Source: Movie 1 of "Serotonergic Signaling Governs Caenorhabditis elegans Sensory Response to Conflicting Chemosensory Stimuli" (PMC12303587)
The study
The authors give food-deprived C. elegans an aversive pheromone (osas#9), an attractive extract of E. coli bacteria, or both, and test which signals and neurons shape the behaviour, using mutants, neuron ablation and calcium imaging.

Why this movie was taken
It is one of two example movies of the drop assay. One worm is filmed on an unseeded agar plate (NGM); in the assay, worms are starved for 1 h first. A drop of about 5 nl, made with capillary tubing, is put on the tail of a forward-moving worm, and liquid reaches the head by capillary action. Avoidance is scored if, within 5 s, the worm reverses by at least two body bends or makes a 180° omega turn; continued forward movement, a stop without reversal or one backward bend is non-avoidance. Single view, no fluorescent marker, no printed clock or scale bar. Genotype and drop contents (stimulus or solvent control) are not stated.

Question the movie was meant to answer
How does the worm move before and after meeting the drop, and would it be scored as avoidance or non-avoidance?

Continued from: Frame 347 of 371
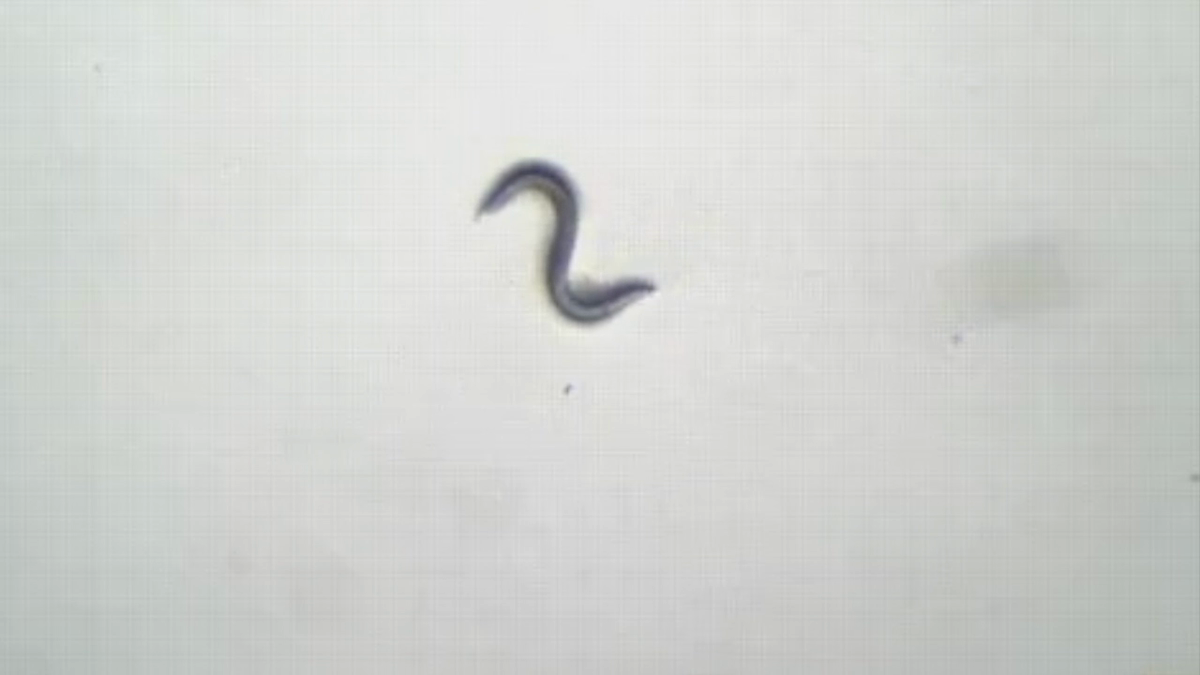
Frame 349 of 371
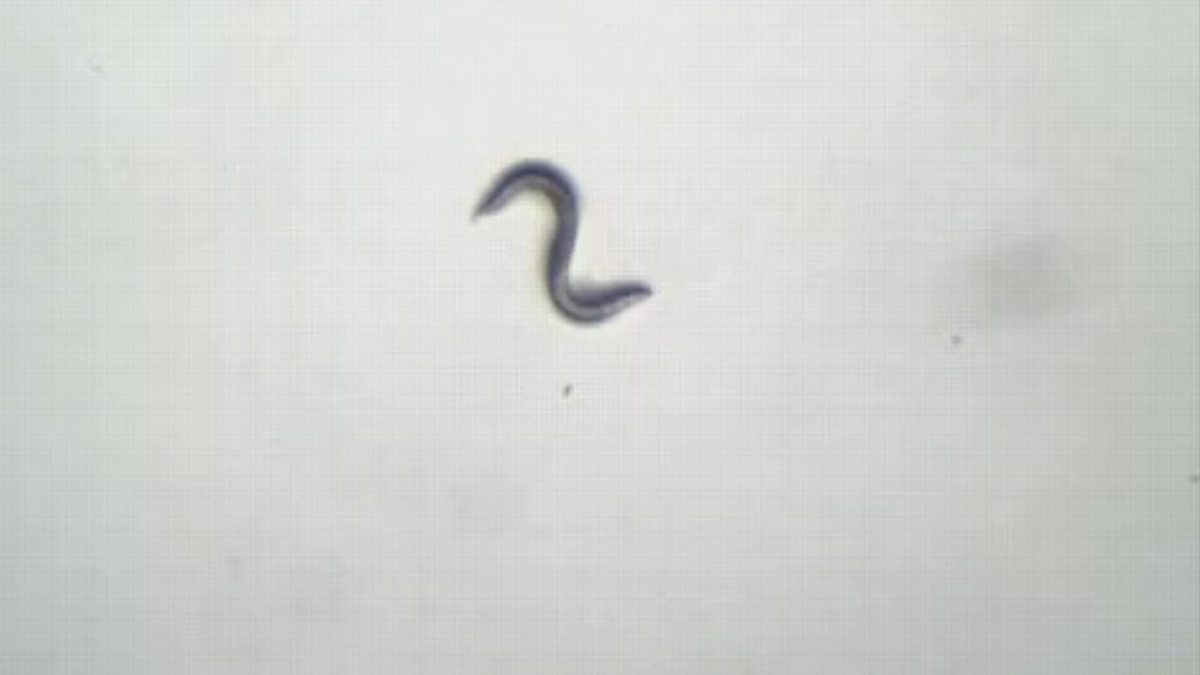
The worm is still reversing, slowly. Over two frames the tail tip pushes outward and the head draws back, each by only about a fifth of a body width, while the U-shaped bend and the rear arch stay in place on the agar. Because both ends move in the backward direction together, the body is probably still sliding along its own track under AVA and A-type motor neuron drive. The late slowing noted last time has therefore not yet become a stop or a return to forward crawling, though so short an interval cannot show whether the drive is fading.

The head makes no clear sideways sweep and does not fold toward an omega turn. The shading inside the U persists beside the retreating head, so contact with leftover liquid remains possible. Nothing here changes the probable avoidance score, which rests on the earlier backward bends.

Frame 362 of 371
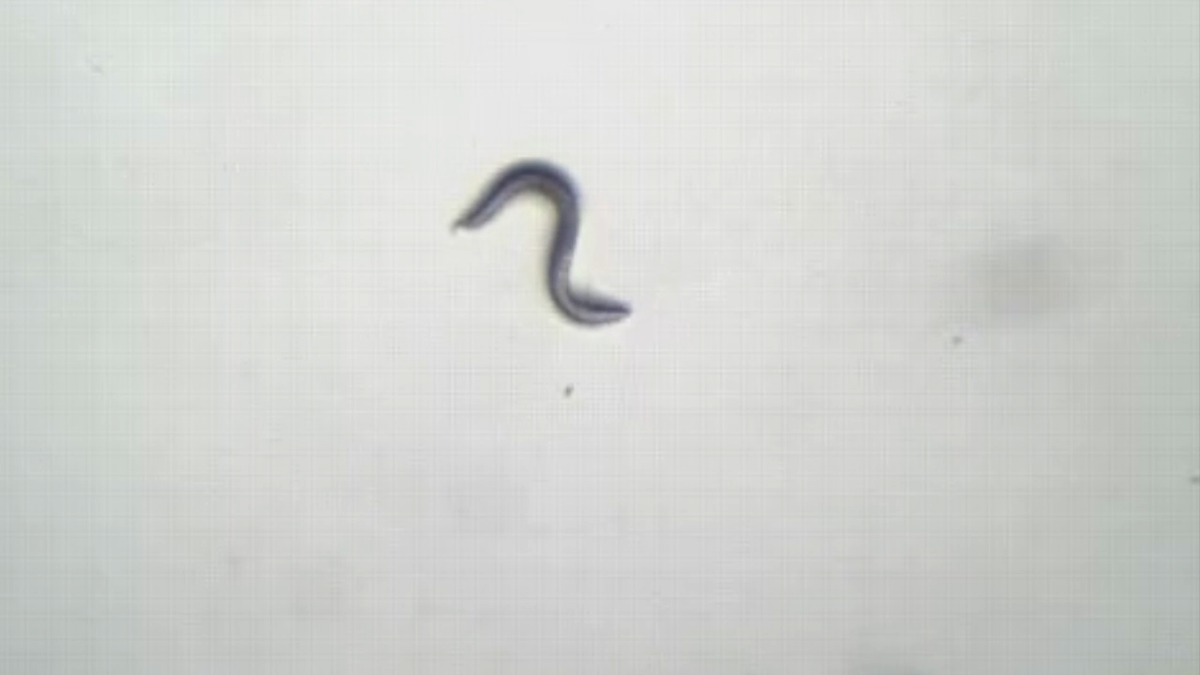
The worm keeps reversing at a slow, fairly steady pace, so the drive to its backward circuit has not visibly faded. The head withdraws by about a tenth of a body length and the tail pushes out by nearly a body width, while the U-shaped bend and the rear arch hold their places on the agar. Near the end of the interval the tail tip flattens and begins to turn the opposite way, probably the start of a fifth backward half-wave as A-type motor neurons switch sides at the rear.

The head also tilts slightly outward, opening the U a little. This could be the older bend running out at the front, or the first hint of a head movement returning; it is too small to call a new sweep or the start of an omega turn.

The shading inside the U persists beside the head, so contact with leftover liquid remains possible. The probable avoidance score is unchanged.

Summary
The worm crawls by passing alternating dorsal and ventral muscle contractions along its body. AVB-type command neurons favour head-to-tail waves, and AVA-type neurons favour the reverse; this circuitry is known from other work, not visible here. Times are frame numbers; seconds assume 30 frames per second, which is not stated.

From frames 1 to 106 the worm crawled forward with ordinary head swings and ignored the approaching capillary. Liquid touched the rear trunk near frame 118 (3.9 s) and reached the head tip by about 121 (4.0 s); the worm was still advancing at frame 134. Its bends then stood almost still from about 140 to 172, and by 176 it had begun to draw its head back. By frame 206 (6.8 s) it was clearly reversing, with waves starting at the tail. The second backward half-wave was complete near frame 258 (8.6 s), a third and fourth followed, and a fifth was probably starting at frame 362. By then the head lay about one body length from its position at frame 134, having travelled roughly one and a half body lengths backward along its curved path, without an omega turn. In the last few frames (362 to 371) retreat nearly stops, so the end of the reversal is not shown.

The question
Before the drop, the worm moved steadily forward (frames 1 and 83). After liquid reached its head, it advanced briefly (134), stalled (about 140 to 172), then reversed in a sustained run (206 to 362). I would score this as avoidance, through reversal rather than an omega turn.

The movie shows the change in movement clearly, but answers the scoring question only partly. The second backward bend finishes near frame 258, about 4.6 s after liquid reaches the head (4.7 s after it first touches the body) at 30 frames per second, close to the 5 s limit; a slower true frame rate or a stricter bend count could change the score. The paper's companion clip makes a useful contrast: that worm also stalls once wetted, but then resumes head-to-tail waves and moves on forward. Its caption nevertheless describes a reversal with two body bends within 4 s, which fits the present worm's behaviour better, so the captions may have been exchanged. Because contents and genotype are unstated, the movie cannot show what caused the reversal.

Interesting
1. The response is delayed. The head is wet by about frame 121, but withdrawal appears only between about 166 and 176, some 1.5 to 1.8 s later at the assumed rate. Sensory neurons may be integrating opposing cues, liquid may reach the amphid pores slowly, or the liquid may first hold the body; the similar stall in the companion clip shows that stopping alone does not predict reversal. The delay is fairly certain; its cause is not. Imaging ASH and AVA calcium with a dyed drop, against solvent, would test this.

2. The reversal outlasts most of the visible pool. AVA activity may be self-sustaining, or liquid dragged with the body may keep stimulating the worm. Persistence is clear; residual exposure is uncertain. A fluorescent tracer in the drop, or silencing AVA midway through reversal, could separate these.

3. The body bends more deeply in reversal (258, 362) than in early crawling (1, 83): mid-trunk curvature roughly doubles. Part of the deepening came before the liquid arrived, as the mid-trunk was already more curved by frame 106, so wetting cannot explain all of it. Stronger A-type motor drive or altered surface tension could explain the rest. I am fairly sure of the difference. Curvature tracking in solvent-treated worms and in dry, optogenetically evoked reversals would help.

